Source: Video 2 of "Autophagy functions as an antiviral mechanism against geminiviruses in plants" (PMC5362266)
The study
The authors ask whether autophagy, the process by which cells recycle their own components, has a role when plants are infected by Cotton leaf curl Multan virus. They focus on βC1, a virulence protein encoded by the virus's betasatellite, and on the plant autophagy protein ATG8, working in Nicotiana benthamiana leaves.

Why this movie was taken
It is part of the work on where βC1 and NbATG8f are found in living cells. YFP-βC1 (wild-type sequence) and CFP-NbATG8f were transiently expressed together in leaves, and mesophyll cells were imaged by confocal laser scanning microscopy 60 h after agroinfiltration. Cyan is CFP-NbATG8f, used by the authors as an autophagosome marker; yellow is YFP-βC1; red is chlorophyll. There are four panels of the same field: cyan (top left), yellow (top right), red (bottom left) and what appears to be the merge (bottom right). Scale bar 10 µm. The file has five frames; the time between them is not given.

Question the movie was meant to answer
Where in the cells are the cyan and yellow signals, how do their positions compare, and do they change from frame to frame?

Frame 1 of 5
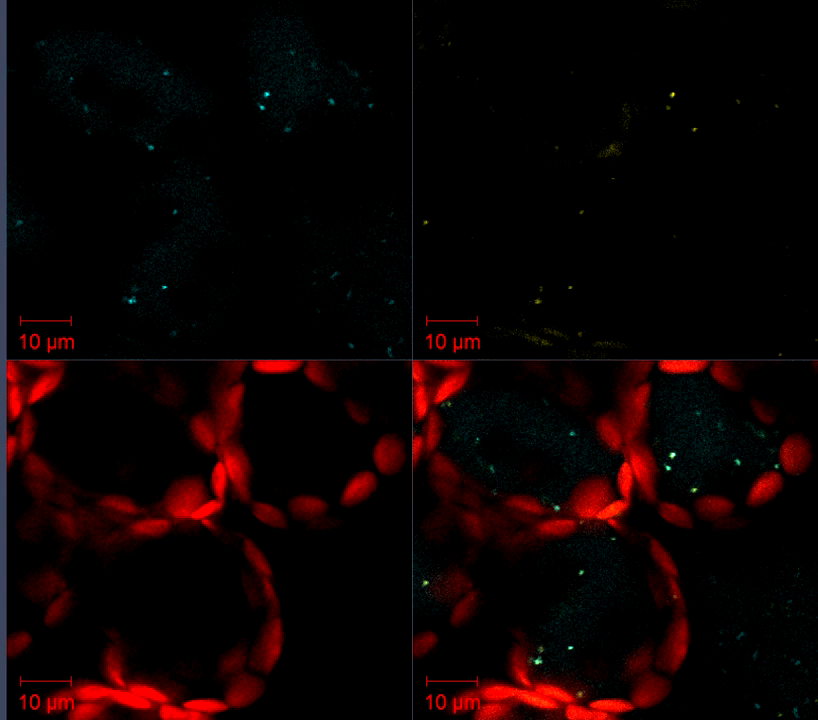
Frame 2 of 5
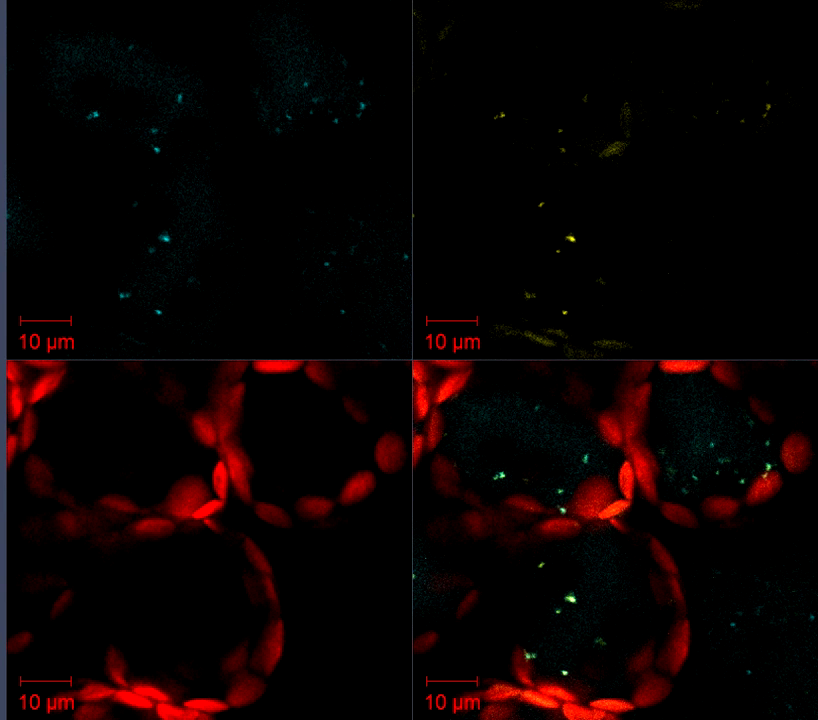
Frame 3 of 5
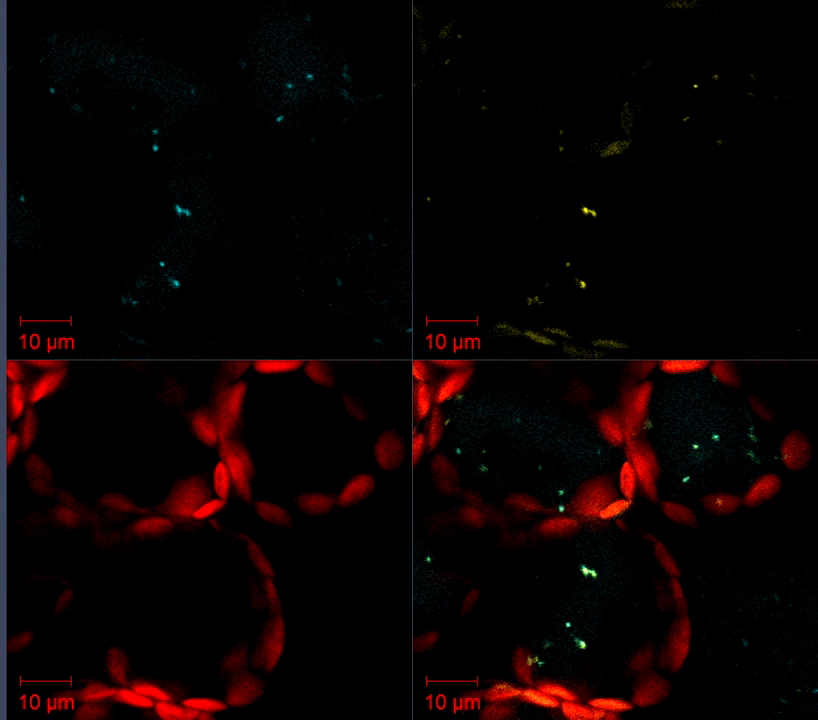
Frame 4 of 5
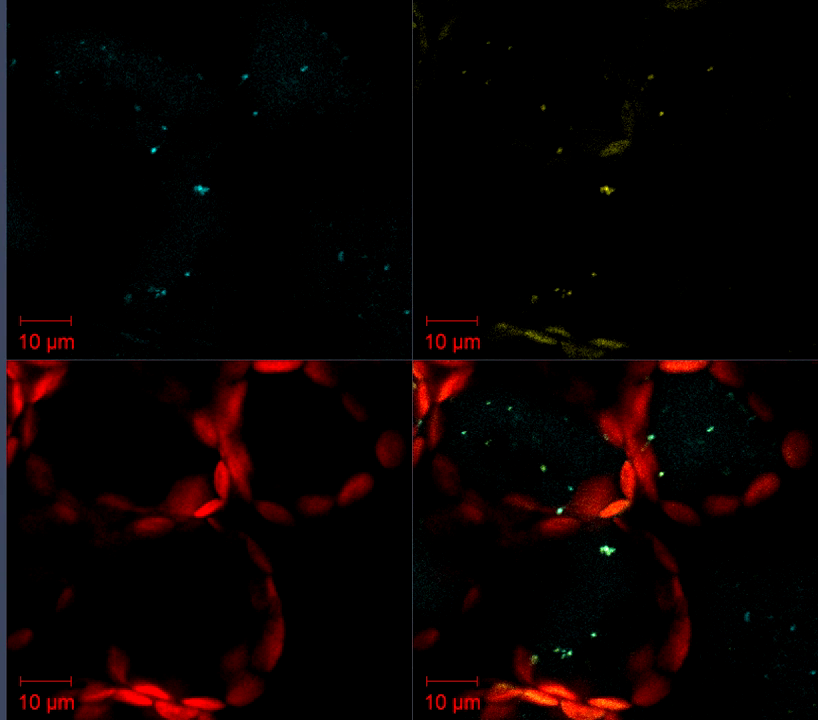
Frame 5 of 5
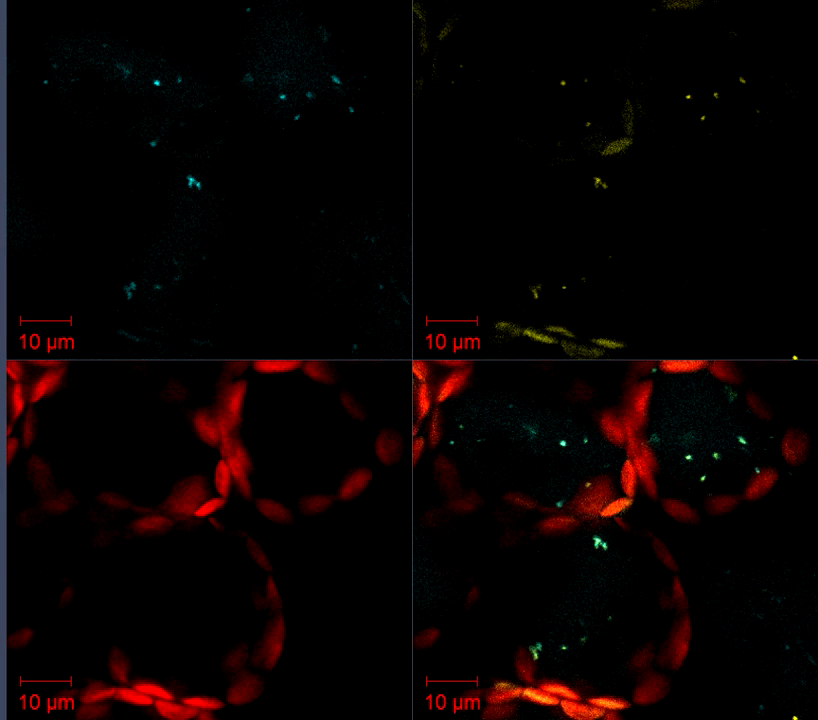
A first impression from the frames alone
A composite NbATG8f structure keeps its total NbATG8f signal while changing shape and losing βC1 signal. Seen: a doublet (frame 3), a lobed cluster (frame 4) and a branched form (frame 5) succeed one another. By the earlier measurements total NbATG8f is unchanged, while βC1 falls by about a fifth and then by nearly a third more. βC1 still follows the lobes, and other double-labelled puncta do not fade the same way, so general bleaching is a poor explanation. Known: YFP is strongly quenched by acid and CFP is more tolerant, so a falling YFP/CFP ratio could report acidification. Inference: several attached autophagosomes, or an overexpression aggregate, may be losing βC1 or becoming acidic. Three ordered frames in one cell with no focus control make this a lead only.

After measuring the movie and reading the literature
One moving double-labelled cluster loses yellow relative to cyan
In one cluster, in one leaf cell, the colour marking a viral protein fell by about 44% over three frames while the autophagy-protein colour stayed level and the outline changed, but no available test shows whether acid, breakdown, bleaching or a change in what the thin focal slice caught is the cause.

First, what could not be tested: pH, protein amount, three-dimensional totals and the frame interval. The test of general bleaching was run and came out against it. So was the test of ordinary scatter, which I had relied on before. The cause of the yellow loss is therefore open.

What is seen is one object in one cell over two frame steps. Its cyan CFP-NbATG8f total is level within 4% from frame 3 to frame 5, while yellow YFP-betaC1 falls 19%, then 31%. Luma, the merge panel and the pixel slope agree, and both resolved lobes fall. An assumed display offset of 30 grey levels would reduce the total loss from 44% to 33%, not remove it. The outline changes at steady area.

The object moves up to 6 um per frame over the cyan haze of the vacuole, and the authors describe Brownian motion of such puncta. Their Figure 2 shows clumped ATG8f bodies and, by electron microscopy, groups of autophagic bodies in vacuoles of infected leaves. A tumbling cluster of autophagic bodies is thus the likely structure (about 80%), though inferred; tumbling alone can change an outline.

Against bleaching as a field-wide cause, the other yellow puncta keep their ratio (median 0.49, 0.61, 0.43, 0.50, 0.64). Against ordinary scatter, 1 of 8 matched steps fell as far as the target's first step and 0 of 8 as far as its second; of four with stable CFP, only one fell, slightly. Eight is few, and the target was picked because it fell.

In favour of a technical cause, the object is absent in frame 1 and smaller in frame 2, so the slice may hold different parts, or different bodies, at each frame. Chlorophyll dims, chloroplast yellow rises and lumen cyan fades, showing that exposure or focus is changing. YFP-wavelength light can raise CFP, so level cyan is not a secure reference. Against this, constant cyan and proportional lobe fading argue for one object.

Acid quenching is plausible, as EYFP has a pKa of 6.9, but Video 1 has measurable yellow haze in the vacuole. Cargo breakdown cannot be told from quenching. Video 1, single-coloured, cannot repeat the ratio test.

I put technical causes near 50%, a real change near 30%, and leave 20% unassigned. The paper reports the co-localisation and motion; in the passages and six figures read it reports no ratio over time. What is left as new is one unexplained ratio fall: a lead of low interest.

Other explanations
Photobleaching, with photophysics of the pair (about 20%). Tested and came out against a general form: non-target puncta do not fade (0.49, 0.61, 0.43, 0.50, 0.64); the lower-left cluster goes 0.39, 0.58, 0.96, 0.92, 0.67. For: chlorophyll red falls 196 to 158, chloroplast yellow rises 7.5 to 20, and lumen cyan falls 3.3 to 1.3, so exposure or focus is changing; CFP can be raised 10-15% by YFP-wavelength light, and bleached YFP can dequench CFP (known). Bodies newly arriving in the slice could hide bleaching, although off-focus bodies are also exposed. Object-specific bleaching is untested.
Acidification quenching YFP (about 20%). For: proportional fall in both lobes; EYFP pKa 6.9; 0 of 8 comparison steps as steep. Against: YFP haze is measurable in the vacuole of Video 1 (green 22-24 against 0), so YFP is not fully dark there; haze gives no pH and the YFP variant was not found. pH test not possible.
Loss or proteolysis of YFP-betaC1 before ATG8f (about 10%). For: level CFP; the paper shows autophagy-dependent betaC1 loss on blots (Figure 5). Against: E-64d is in the CFP-NbATG8f imaging Methods (use in this movie unknown); no protein-level test here.
Black-level clipping, channel lag or compression: not enough to explain the fall.

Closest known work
Nearest: PMC5362266 (source; passages and six figures opened). Same: co-labelled vacuolar puncta, Brownian motion, clumped autophagic bodies. Left over as new: only the falling YFP/CFP ratio of one cluster, cause unknown.
PMC3072413 (passages opened): CFP rises 10-15% under YFP-wavelength light; reviews YFP photoconversion. Not plants.
PMC6508812 (passages opened): EYFP pKa 6.9, yellow proteins and low pH in N. benthamiana apoplast. Not autophagic bodies.
PMC9083259 (passages opened): plant vacuole pH 5.4-5.8, said to make the mCherry-GFP colour-change assay unusable. About GFP, not YFP.
PMC11727600 (passages opened): autophagic bodies degrade quickly unless inhibited; inner-membrane ATG8 degrades in the vacuole.
PMC13377104 (passages opened): two-colour time-lapse of ATG8 bodies in the vacuole; no ratio loss found in passages read.
PMC8496818 (abstract only): betaC1 of another betasatellite in NBR1 cytoplasmic granules.

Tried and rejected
General bleaching: failed, non-target ratios do not fall. Ordinary ratio scatter as sufficient cause: failed, 0 of 8 steps as steep as the second target step, and several comparison matches have large CFP changes or doubtful identity. Two-step falls do occur elsewhere but with CFP not level: lower-left -0.36 with CFP doubling; a near-stationary punctum -1.06 with CFP down 0.40 log units. Clipping: lowers the loss to 33% at an assumed offset of 30, does not remove it. One resolved lobe alone leaving focus: not supported. Video 1 total puncta signal ends at 0.80 of start (Spearman -0.69, p 0.058), inconclusive.

